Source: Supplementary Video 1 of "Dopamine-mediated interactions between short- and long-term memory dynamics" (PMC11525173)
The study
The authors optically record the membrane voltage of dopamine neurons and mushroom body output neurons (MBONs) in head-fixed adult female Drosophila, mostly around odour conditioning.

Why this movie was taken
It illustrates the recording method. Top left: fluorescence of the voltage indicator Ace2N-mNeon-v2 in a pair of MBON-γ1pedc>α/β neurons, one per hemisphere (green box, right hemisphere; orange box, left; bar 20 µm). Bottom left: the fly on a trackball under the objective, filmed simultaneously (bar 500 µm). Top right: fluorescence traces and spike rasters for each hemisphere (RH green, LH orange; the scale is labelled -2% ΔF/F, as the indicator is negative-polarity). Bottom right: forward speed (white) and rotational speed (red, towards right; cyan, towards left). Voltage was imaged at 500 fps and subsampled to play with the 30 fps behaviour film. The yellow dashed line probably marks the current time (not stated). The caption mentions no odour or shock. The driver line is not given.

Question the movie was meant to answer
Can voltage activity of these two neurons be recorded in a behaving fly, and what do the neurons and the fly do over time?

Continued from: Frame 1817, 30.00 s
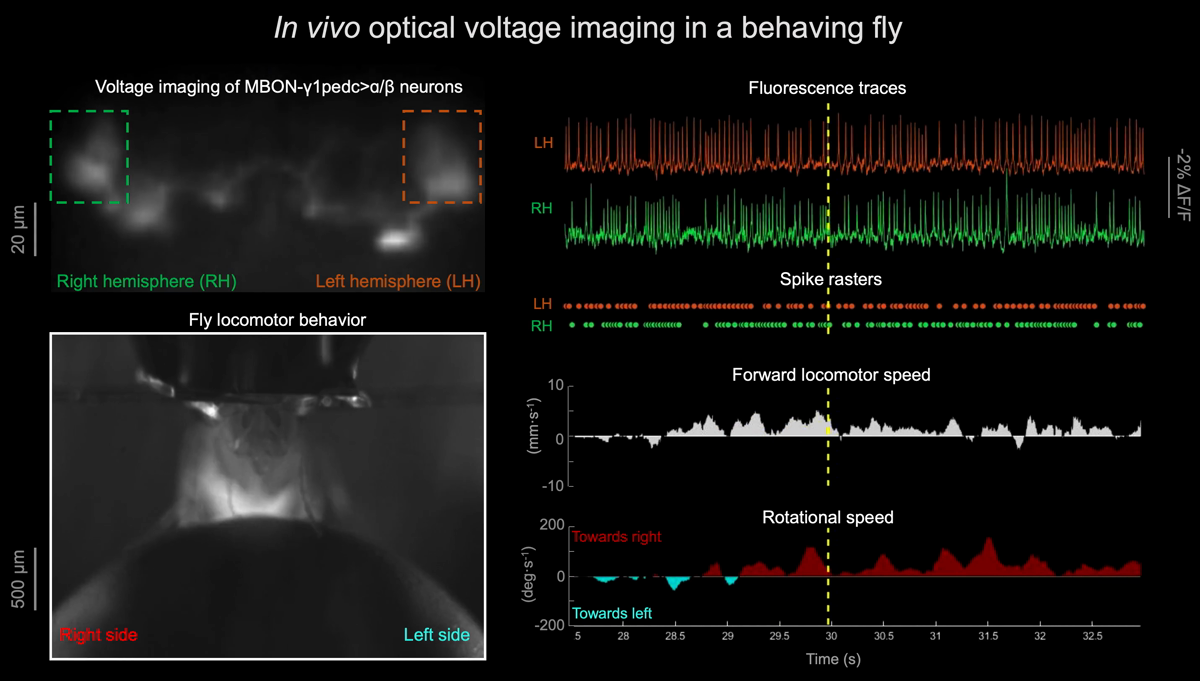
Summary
The two MBON-γ1pedc>α/β neurons, one per hemisphere, are known to pool cholinergic Kenyon cell input and to inhibit other mushroom body outputs through GABA. In this movie both fire tonically and irregularly throughout, averaging about 15–16 spikes per second, with no odour or shock mentioned. Times here follow the trace clock. Until about 3.5 s the fly barely moves, yet both neurons spike. It then walks in stop-start bouts of 3–5 mm/s, with brief backward steps and mostly rightward turns, and firing continues. The neurons pause together near 0.7 and 0.95 s at rest and near 12.4 and 13.0 s, either side of a reversal. Near 14.3, 19.65, 23.65 and 26.35 s they stop within about 80 ms of each other, but the right stays silent longer, its recovery after 14.3 and 19.65 s taking most of a second. At other times they differ: from 28.5 to 29.6 s their rates shift in opposite directions. Fluctuating Kenyon cell drive, inhibition and intrinsic excitability probably shape these patterns.

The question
The movie clearly shows that spikes can be recorded from both neurons while a fly behaves. Sharp Ace2N-mNeon-v2 transients remain resolved on each side at rest (2.00 s), walking backward (14.15 s), near a stop (17.60 s) and during walking bouts (30.00 s).

It answers only partly what neurons and fly do over time. Firing is similar when the ball is nearly still (left about 16, right about 13–14 per second) and during walking (about 17 and 15), and neither neuron consistently follows walking, stopping or turning. Precise timing is limited: the fly film runs about 0.3 s ahead of the speed traces, and the opening frame's voltage traces are shifted by about half a second. With one fly and about 30 s, weak or delayed coupling to movement remains possible.

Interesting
1. The right neuron repeatedly moves from dense firing to a silence longer than its partner's (near 14.3, 19.7 and 26.4 s), which could reflect stronger adaptation on top of a shared loss of drive. The pattern is visible, but the cause is uncertain because the run ending at 29.6 s lacks a clear silence. Current injection during patch recording, with Kenyon cell transmission blocked, would separate these explanations.

2. Shared pauses suggest occasional common inhibition or loss of drive. Overlapping gaps total about 1.1 s, roughly twice what is expected when one spike train is shifted in time against the other, yet single spikes are not synchronized across the midline. Confidence is moderate, since this is one short recording. Repeating the test in many flies, then silencing candidate inputs such as the inhibitory APL neurons, could find the source; crossed inhibition is another candidate, as each neuron's axon is known to reach the opposite peduncle (PMC4273437).

3. The fly turns right for about 60% of the time and left for about 5%, which could be an individual bias or uneven mounting. The asymmetry is clear here, but its link to the two neurons is speculative: the right neuron's rate correlates only weakly with rightward turning. Remounting the fly, recording many flies and activating one neuron at a time would test whether hemispheric imbalance influences turning.

